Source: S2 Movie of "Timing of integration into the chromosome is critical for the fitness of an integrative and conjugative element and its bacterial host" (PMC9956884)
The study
ICEBs1 is a mobile DNA element that sits in the bacterial chromosome. When activated, it normally excises, replicates as a circle and can transfer to other cells. The authors study when it integrates in new host cells and how that timing matters.

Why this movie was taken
The cells (strain SAM427) carry ICEBs1 lacking xis, the gene needed for excision, so the element can be activated but stays in the chromosome. They serve as a stand-in for new hosts in which the element integrates early. The element was activated in liquid culture at 37°C for 60 min by adding xylose (which induces rapI); cells were then washed and spotted on a nutrient-rich agarose pad. Single greyscale panel, apparently phase contrast (not stated for this movie), cells dark; no fluorescence is shown. One frame every 3 min for 3 h; the printed clock reads hours:minutes on the pad. Scale bar 5 µm. A companion movie shows cells with the normal element.

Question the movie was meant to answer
What is the fate of individual cells over the 3 h following activation of an element that cannot excise?

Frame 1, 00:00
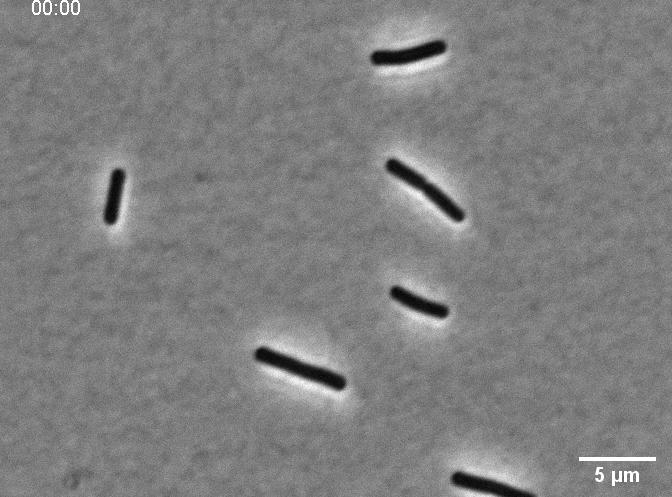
Six *Bacillus subtilis* rods sit apart on the pad an hour after ICEBs1 was activated, and none yet shows outward damage. All are evenly dark, which in phase contrast indicates dense cytoplasm inside an intact envelope. The five wholly in view are about 3.5–6 µm long, a range expected of growing cells at different cell-cycle stages. One of the longer rods narrows and bends slightly at its middle, probably a division site with a septum formed or forming, so this cell was probably still dividing recently.

From other work, the repressor ImmR normally keeps ICEBs1 quiet. Xylose-induced RapI leads the protease ImmA to cleave ImmR, switching on the element's genes. Int and Xis then excise the element as a circle; the relaxase NicK nicks its origin of transfer, and rolling-circle replication begins. Without *xis*, the element stays put, yet NicK can still nick and start replication, now within the host chromosome. That could produce DNA damage, an SOS response and blocked division, or expression of element genes could itself harm the cell. The movie asks whether these cells keep growing and dividing, arrest, elongate or lyse. Nothing here reports activation cell by cell, so individual rods may differ.

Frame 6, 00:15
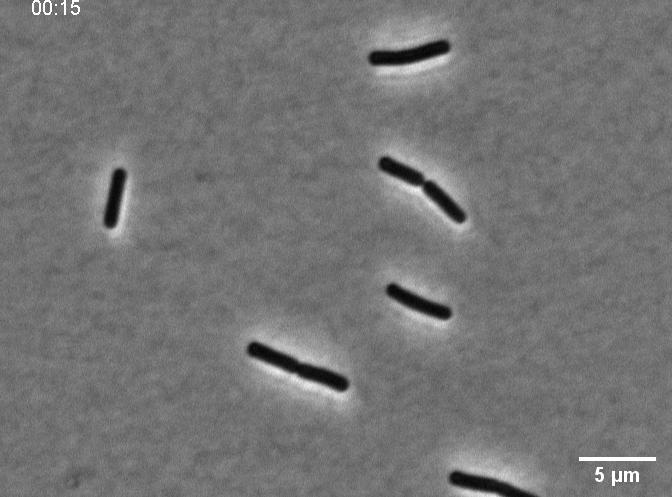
The cells are still growing, and two are completing division-related steps, so activation has not brought them to an immediate halt. The five rods wholly in view lengthen by roughly 7–13% in 15 min while staying dense and intact, so their envelopes are still expanding without leaking.

The rod with the pinched middle now resolves into two daughters, each about 3 µm long and still touching at their new poles, which supports the earlier reading of a division site. The long rod below them, smooth at first, gains a midcell notch that becomes clear by about 00:12. *B. subtilis* builds a cross-wall first, and autolysins then split it to shape the poles. These septa could therefore predate any damage, and their splitting does not show that new divisions can start.

This growth rate implies a doubling time of very roughly 85–140 min, slow for rich medium at 37°C. Cells carrying the normal element in the companion movie also start slowly, gaining about 13–15% in the same 15 min, so adjustment to the pad probably explains much of it. The remaining difference could be early harm, but one pad of each strain cannot settle that, and the stage temperature is not given.

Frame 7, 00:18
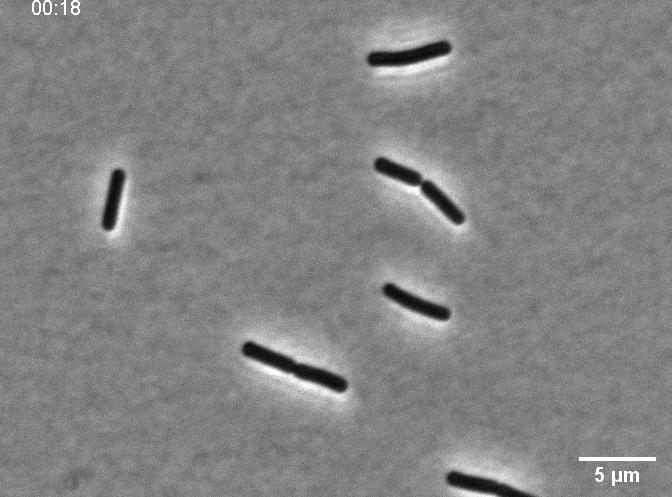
The cells keep elongating with their envelopes intact, and no rod has visibly changed course in these three minutes. The rods wholly in view gain roughly 2–5% in length while keeping their width and staying uniformly dense. Wall synthesis therefore still adds material along the cell sides, and nothing suggests leakage or swelling. The gain is at least as fast as the earlier average, but one interval is too short to show that growth is speeding up.

The two daughters of the separated pair remain in contact at their new poles, and the long rod keeps its midcell notch without clearly splitting further. Neither of the shorter unconstricted rods nor the gently curved one gains a notch. That fits cells still too early in their cycle to divide, but also a block to new division, for example by the SOS-induced inhibitor YneA. Growth can continue while chromosome damage builds up, so continued elongation does not yet show that these cells have escaped harm.

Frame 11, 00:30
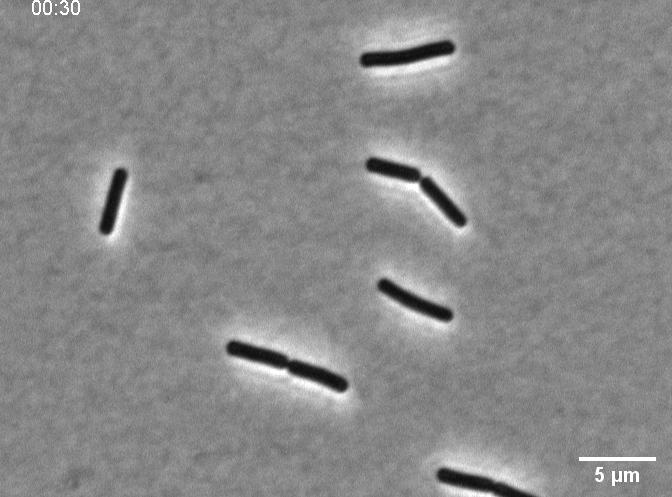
The cells are still growing, and the long rod is completing separation, so activation an hour or more ago has not stopped wall growth or the splitting of existing septa. Over 12 minutes most cells lengthen by about 10–13% at constant width and density, implying a doubling time of roughly 70–85 min. That is no slower than before and perhaps slightly faster, which weakly favours adjustment to the pad over early harm as the reason for the slow start.

The long rod's notch deepens until two cells, each about 4 µm long, meet at narrow new poles, probably as autolysins cut the shared wall. The older pair's daughters stay in contact but pivot as they elongate. The rod at the field edge now shows a pinch, so a third cell is at a late division step.

The other three rods, the longest now over 6 µm, have no visible constriction. A septum can precede any notch, so neither normal timing nor a division block is excluded.

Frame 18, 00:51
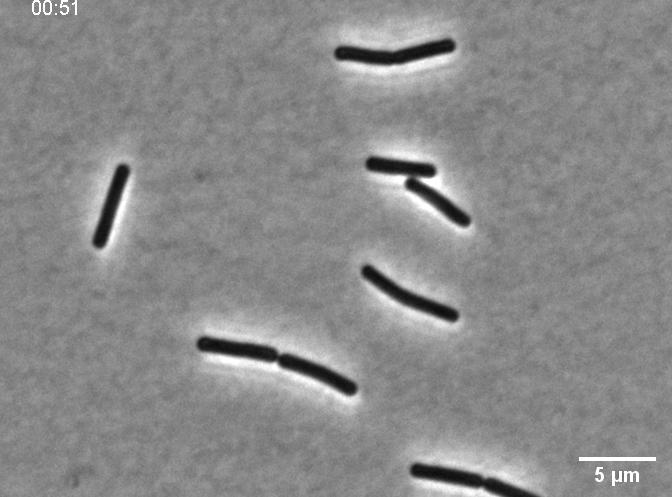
The cells are growing faster, and the pairs are completing separation. Most rods lengthen by 20–32% in 21 minutes at steady width and density, implying a doubling time of roughly 55–65 min for most. This acceleration strengthens adjustment to the pad as the explanation for the slow start. It does not rule out a cost of the activated element: well-resolved rods carrying the normal element in the companion movie gain about 43–45% over the same interval, so these cells may already be held back, though pad differences could contribute.

Between 00:36 and 00:42 the older pair's new poles slip past each other, so these daughters are no longer joined end to end. Their continued elongation probably drove the slip once the shared wall was cut. The edge rod's pinch deepens into two poles, while the long pair stays nearly end to end.

The uppermost rod, now about 8 µm, develops a sharp bend at midcell, probably a division site where a cross-wall is starting to split. The curved rod, about 7 µm, and the isolated rod, nearly 6 µm, still show no clear notch. Delayed division remains possible, but unsplit septa would look the same.

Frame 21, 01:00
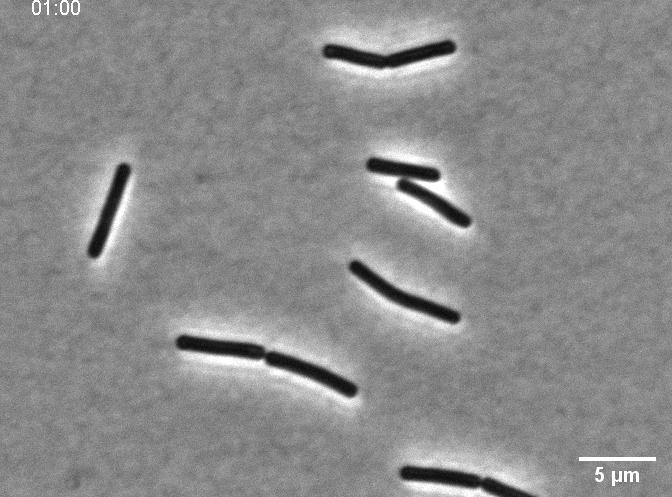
The cells are still growing at about the pace reached before 00:51, so two hours after induction began the element still has not stopped wall expansion. Most rods lengthen by 9–14% in 9 minutes at steady width and density, a doubling time near 50–70 min. The upper daughter of the older pair gains only about 5% and is now roughly 4.8 µm, against 5.5 µm for its sister. It may be an early laggard, but so small a difference is near measurement error.

The uppermost rod, almost 9 µm, folds more sharply at midcell, which strengthens the reading of a cross-wall starting to split there, with elongating halves pushing against a weakening joint. The curved rod, about 8 µm, becomes slightly more angular at its middle, possibly the same process at an earlier stage. The isolated rod reaches about 6.5 µm without a notch. No new separation is completed, so delayed division, unsplit septa and normal timing all remain possible.

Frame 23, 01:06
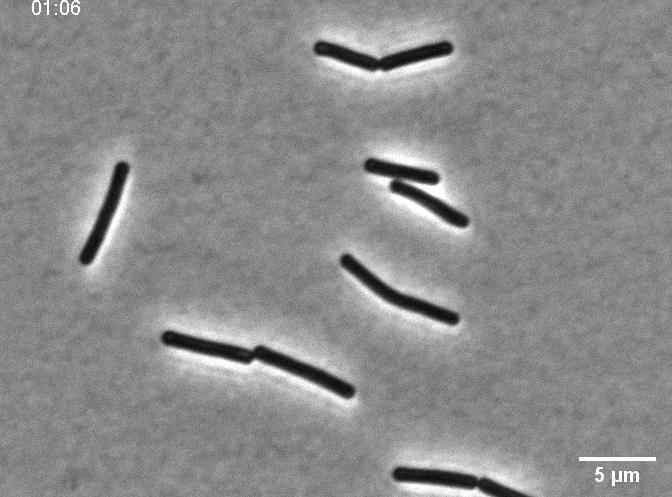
The uppermost rod is now splitting its cross-wall. Its fold sharpens into a distinct notch by 01:06, leaving two cells of about 4.5 µm joined at narrow new poles. This confirms the earlier reading of a midcell septum, though the movie cannot show whether that septum formed before or after activation.

The long pair's contact also gives way. Between 01:03 and 01:06 the right-hand cell's new pole jumps to the other side of its sister's, probably because elongation loaded a nearly cut wall link until it slipped.

Most cells lengthen by about 5–11% in six minutes at steady width, so growth continues overall. The older pair's upper daughter gains only about 2%, and its sister about 4%. A second slow interval makes that daughter a stronger candidate for a laggard, but it stays dense and intact, and the difference is still small.

The curved rod, near 9 µm, and the isolated rod, about 7 µm, keep elongating without a clear notch, compatible with delayed division or hidden septa.

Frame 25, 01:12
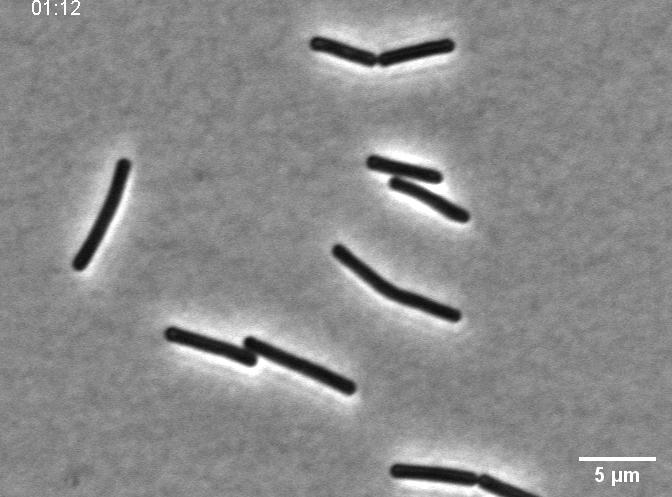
The cells are now growing at clearly different rates, the first sign that activation may be slowing some of them. In six minutes the curved rod (now about 9.6 µm), the isolated rod (about 8 µm) and the right-hand cell of the long pair (nearly 8 µm) each gain roughly 10–12%. The left-hand sister gains only about 3%, as do the cells of the uppermost pair, and both daughters of the older pair gain about 2% or less. The suspected laggard therefore no longer stands alone.

Neighbours on the same pad, even sisters, differ, so a shared cause such as temperature or nutrients is unlikely. Unequal activation or chromosome damage probably contributes, though ordinary variation remains possible. The slow cells stay dense and intact, so slowing comes without visible lysis.

The fast right-hand cell extends its new pole alongside its sister's, confirming that their end-to-end link is lost. The curved and isolated rods still lack a clear notch, making delayed division more plausible without excluding hidden septa.

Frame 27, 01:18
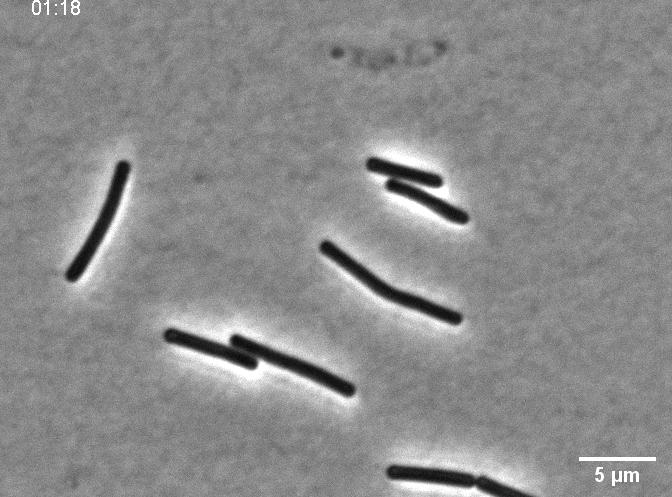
Both cells of the uppermost pair lyse between 01:15 and 01:18, the movie's first visible deaths, over two hours after activation began. Still dense and barely longer at 01:15, they have become a faint, granular remnant, so the envelope failed and most cytoplasm escaped within minutes. The remnant is shorter than the living pair, as expected when a wall loses turgor.

Their slow growth preceded collapse, so slowing can end in lysis, contrary to what 01:12 suggested. The sisters' shared loss points to a common history of damage, or to a septum not fully sealed. SOS-induced prophages such as PBSX lyse damaged *B. subtilis* in other work (PMC11841131) and could contribute. They are probably not essential: in a companion movie presented to exclude SPβ, PBSX and *skin*, cells with the trapped element also burst. Chromosome or envelope failure, or toxic element products, remain candidates.

The curved rod (nearly 11 µm), isolated rod and right-hand cell of the long pair (both nearly 9 µm) gain another 8–12% without clear notches, increasingly suggesting blocked division. The older pair's upper daughter has almost stopped, and its sister and the long pair's left-hand cell gain only 2–3%. Intact cells with the normal element slow to about 4% in the same six minutes of their movie, so modest slowing alone does not foretell death.

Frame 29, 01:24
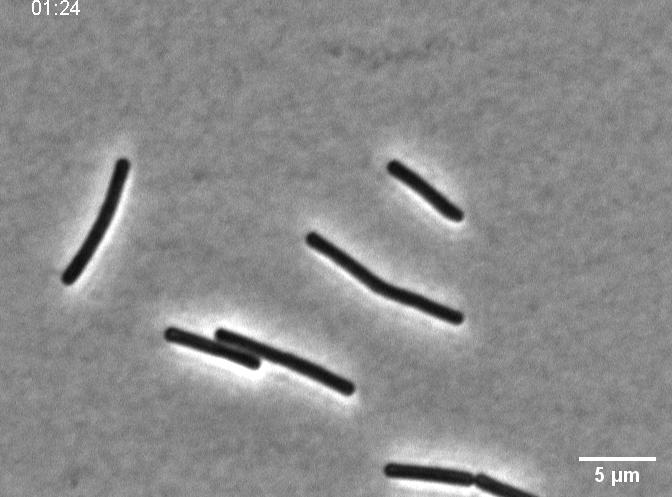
The older pair's upper daughter, the cell with the longest record of slow growth, disappears between 01:18 and 01:21. It was still dense and sharply outlined at 01:18, so lysis like its neighbours' is the most likely cause. No clear remnant can be seen, but most of the place it occupied now lies within the bright phase halo of its sister, where a faint one would be hidden; detachment from the pad is possible but not favoured by this. Its sister survives with little growth, at about 6 µm, and pivots into the vacated space, probably released from contact. The earlier victims' remnant fades to a trace as their leaked contents disperse and perhaps their walls are digested.

Growth rates diverge further. The curved rod (nearly 12 µm) and the right-hand cell of the long pair (about 10 µm) each gain roughly 9–11% in six minutes, still without a clear notch, strengthening the case for blocked division. The left-hand sister gains only about 4%, and the inner edge cell hardly grows. The isolated rod's gain falls to about 5%, so a formerly fast cell may now be faltering.

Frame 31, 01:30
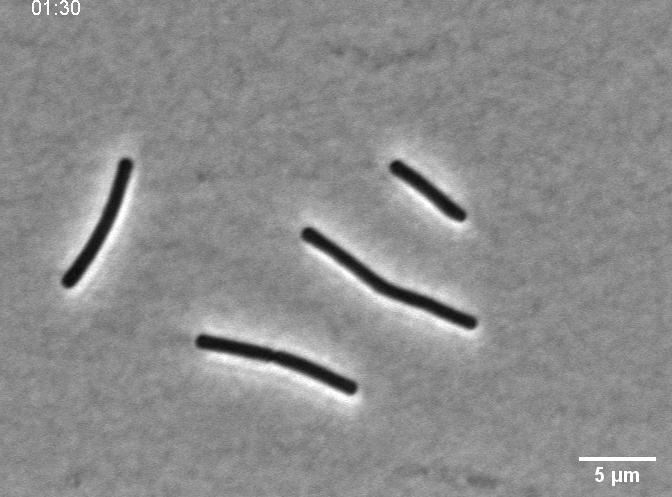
Slow growth is again followed by loss. The edge pair disappears between 01:24 and 01:27, its inner cell leaving a faint granular remnant that indicates lysis. The long pair's left-hand sister, still dense at 01:27, is gone by 01:30. Lysis is likely: its place is now mostly covered by its sister and her bright halo, which would hide a faint remnant, so detachment is possible but the lack of a clear trace is not evidence for it. As in the uppermost pair, two attached sisters vanish within one interval, favouring shared damage history or a shared compartment.

The left-hand cell's sister survives, swings its pole into the vacated space and lengthens about 12% to 11 µm. It now has a midcell notch, so my case for blocked division was too strong for this cell: it probably had a hidden cross-wall. When that septum formed is unknown.

The curved rod gains about 10%, reaching 13 µm with its midcell bend but no definite notch. The isolated rod gains only 2–3%, close to the rate of intact companion cells with the normal element at this time, so it is slower than before but not yet clearly failing. The older pair's survivor has essentially stopped and more closely resembles earlier victims before loss, though arrest without lysis is also possible.

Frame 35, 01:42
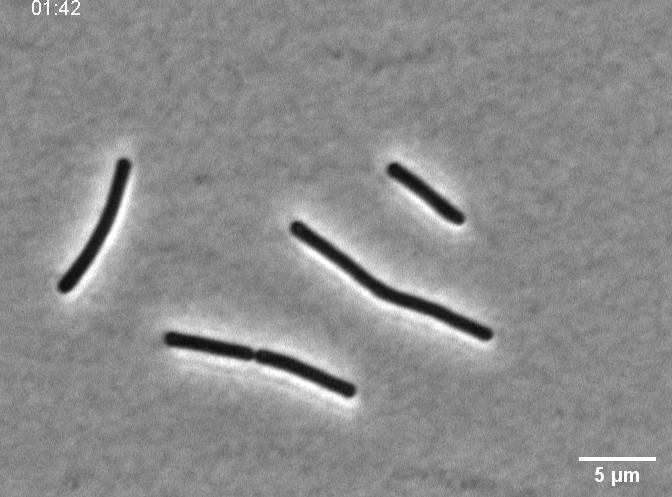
The population is now splitting into growing and stalled cells, and none of the four lineages still present is lost in these 12 minutes. The fast sister from the long pair completes its division: its notch deepens by 01:36 into two facing poles, leaving daughters of about 6 and 7 µm. Autolysins have evidently cut most of the shared wall, and both daughters lengthen, so this lineage is tolerating activation or escaped its full effect.

The curved rod gains about 15%, passing 15 µm, a somewhat slower pace than before. Its midcell bend persists without a notch and a weaker bend appears halfway along one arm. It is probably delayed in division, though it may be an unsplit chain of cells.

The isolated rod gains only about 4%, and the older pair's survivor none. Both remain dense, so growth has stalled before any envelope failure. Earlier victims were slow for up to 20 minutes before loss, so lasting arrest is not yet established.

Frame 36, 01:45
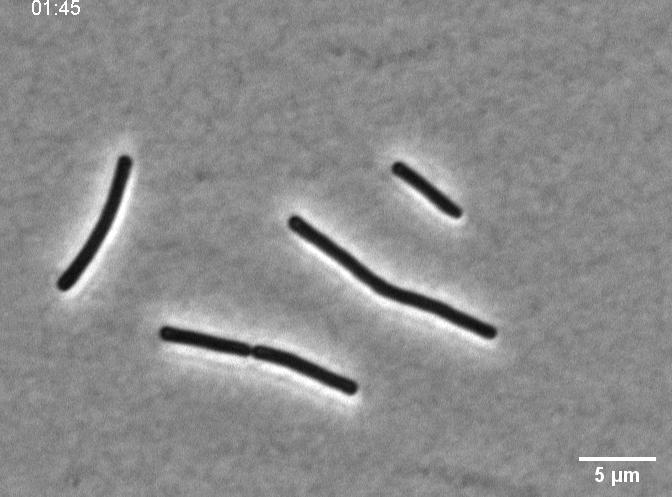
The older pair's survivor, which had already stopped growing, now shrinks, probably because it is losing turgor. It shortens by about 10%, from roughly 6.0 to 5.4 µm, with both poles drawing inward, and looks slightly thinner too. A living *B. subtilis* wall is stretched elastically by internal pressure, so it recoils if water and small solutes escape. Because the cell remains dark and smooth, most large cytoplasmic molecules have evidently not left. A damaged or permeabilised membrane inside a still largely intact wall would fit this. A phage holin is only one way to make such a leak, and general envelope failure is another. Tilting could also shorten the outline, but would not thin it and both poles stay similarly sharp. If turgor is falling, this cell's arrest is probably giving way to death.

The isolated rod remains dense but hardly gains length, so it is nearly stalled without yet recoiling. The separated daughters together lengthen about 3%, and the curved rod about 3% without a notch. Growth and envelope decline therefore coexist among neighbours, again pointing to cell-specific damage.

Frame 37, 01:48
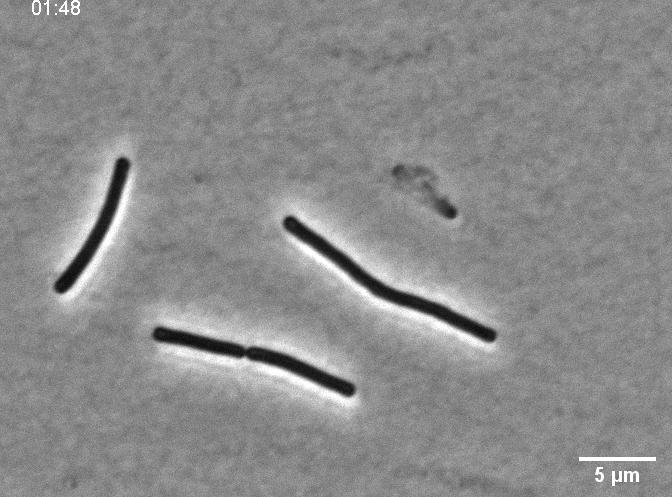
The older pair's survivor lyses between 01:45 and 01:48, which strongly supports the reading that its shrinkage was turgor loss. Its dense cytoplasm gives way to a patchy remnant about 5 µm long, with material still held at one pole and a nearly empty middle. Faint matter lies to the side of its other end, along the place its sister occupied before vanishing. It may be that sister's residue, uncovered now that the bright halo of the living cell is gone, which would support lysis over detachment; contents spilled sideways from the present rupture are the alternative. Shrinkage followed by rupture would fit a membrane that leaked before its wall opened. A phage holin and lysin act in that order, but autolysins acting on a damaged cell could look similar.

This cell outlived its sister by about 27 minutes. Attached sisters vanished together, whereas these separated daughters did not, which favours a shared compartment over damage history alone, though the sample is tiny.

The curved rod gains about 3% without a notch, and the separated daughters a similar amount. The isolated rod, near 9.8 µm, remains dense but nearly stalled, making it the likeliest next casualty.

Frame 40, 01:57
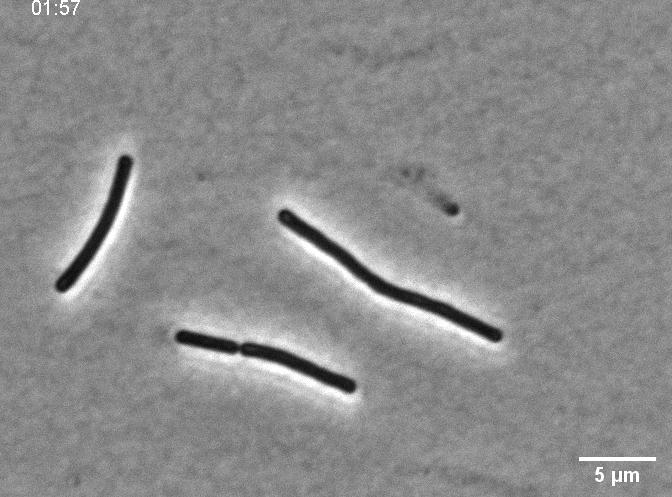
The left-hand separated daughter abruptly loses about 2 µm of dense length between 01:54 and 01:57, probably because a compartment at its outer end lysed. It had reached about 6.5 µm, but only about 4.5 µm remains dark. Its outer micron or so had already become slightly thinner by 01:51–01:54, as if that end were losing pressure first. The remaining part keeps its full width and density, its inner pole barely moves, and a faint smudge lies beyond its new dense end, within the emptied stretch. A hidden cross-wall would explain how one compartment empties while the next stays dense; whole-cell turgor loss is less likely at this size, but tilting or recoil cannot be excluded. This weakens my suggestion at 01:42 that the lineage was tolerating activation, and shows that steady growth need not protect a cell.

Its sister gains about 5%, mostly before 01:54. The curved rod also gains about 5–6%, nearing 17 µm without a definite notch, so it keeps elongating but more slowly than an hour earlier. The isolated rod, my predicted next casualty, stays dense and nearly stalled. The lysed survivor's remnant keeps fading, its last dense material retained at one pole.

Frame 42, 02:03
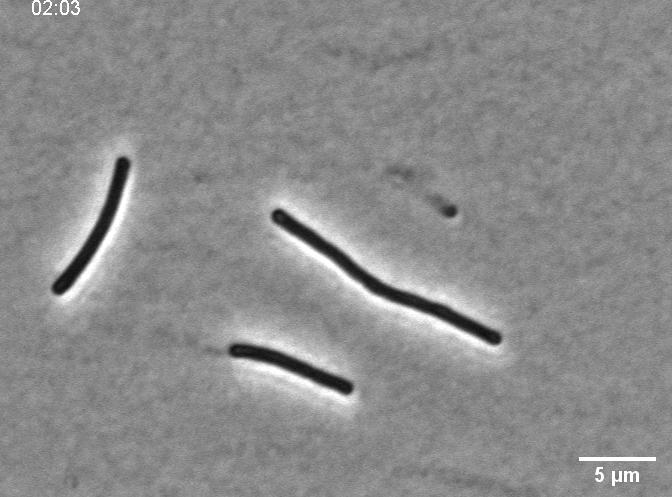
The left-hand separated daughter finishes lysing between 01:57 and 02:00. Its remaining 4–4.5 µm of dense cytoplasm disappears, leaving a faint broken thread that reaches to its sister's pole, probably wall remnant and leaked material. At 02:00 this residue extends beyond the dense end seen at 01:57, toward where the outer pole lay at 01:54. That favours an outer compartment that emptied in place over recoil of the whole cell, although lengthwise residue of the lost left-hand neighbour overlaps part of the track. If a hidden cross-wall was there, it protected the second compartment for only a few minutes.

The sister stays dense and lengthens about 5–7%, to roughly 8.5 µm, so the leak did not spread through their contact. This again suggests that a completed septum isolates each daughter's cytoplasm, though it does not show that the survivor is free of damage.

The curved rod gains only about 2–3%, reaching just over 17 µm without a definite notch, so elongation continues but keeps slowing. The isolated rod remains dense with barely any growth. It has been nearly stalled for about 20 minutes without lysis, so stalling does not lead to rupture on a fixed schedule.

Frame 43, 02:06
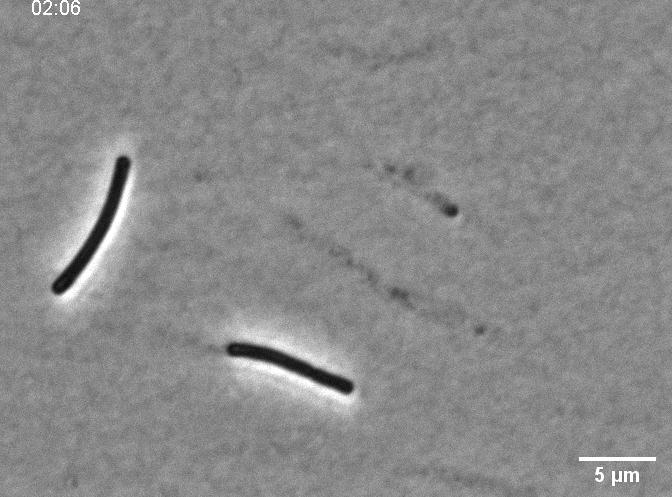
The curved rod, the longest cell in the field, lyses between 02:03 and 02:06. Its dense cytoplasm gives way to a faint beaded track about 14–15 µm long, shorter than the living rod, as expected when a wall loses turgor. The clumps are probably wall fragments and condensed cell contents, perhaps including nucleoids. The whole length empties within three minutes, which favours one continuous filament with blocked division over a chain of sealed cells. Even so, the uppermost pair also emptied together despite a visible notch, so hidden septa are not excluded.

This cell had slowed but was still elongating at 02:03, and no shrinkage was caught beforehand, so neither full arrest nor a long leaky phase is needed before rupture.

Only two dense cells remain. The surviving separated daughter gains about 2% at most, close to measurement error. The isolated rod is stalled but intact, outlasting a cell that grew far more, so growth rate poorly predicts the order of death.

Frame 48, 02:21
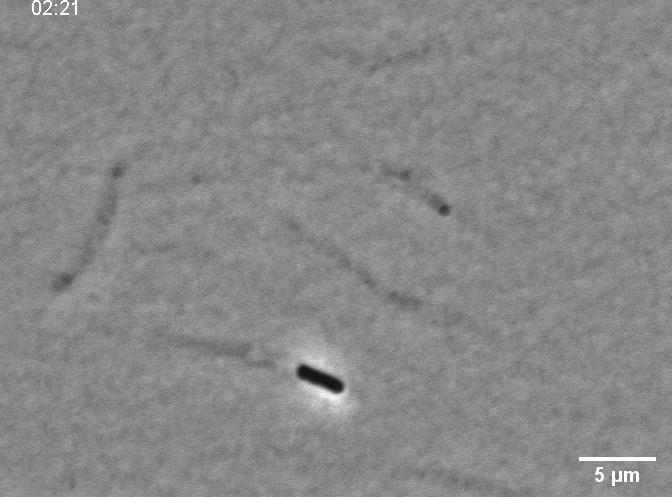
Death reaches the last two intact cells, leaving a single dense compartment in view. Between 02:09 and 02:12 about 5.5 µm of the surviving daughter empties into a faint granular track, while its outer 3 µm or so stays dark and sharply bounded through 02:21. A small notch had become visible at just this boundary by 02:09, so a cross-wall was already there and starting to split. Whole-cell recoil could not shorten a rod of nearly 9 µm so far while leaving a long remnant in place. Unlike the brief dense remainder of its sister, this compartment has held for at least 9 minutes, so a septum can isolate a cell from its neighbour's lysis. It has gained very little length since then, so survival need not mean recovery.

The isolated rod lyses between 02:18 and 02:21, leaving a faint outline about 15% shorter with clumps at both ends. It had crept by only about 5–6% in the preceding 35 minutes without detectable shrinkage, so its near-arrest delayed rather than prevented death. PBSX could still contribute, but a companion movie presented to exclude the resident prophages also shows lysis, so chromosome damage or direct element toxicity must be able to kill without it.

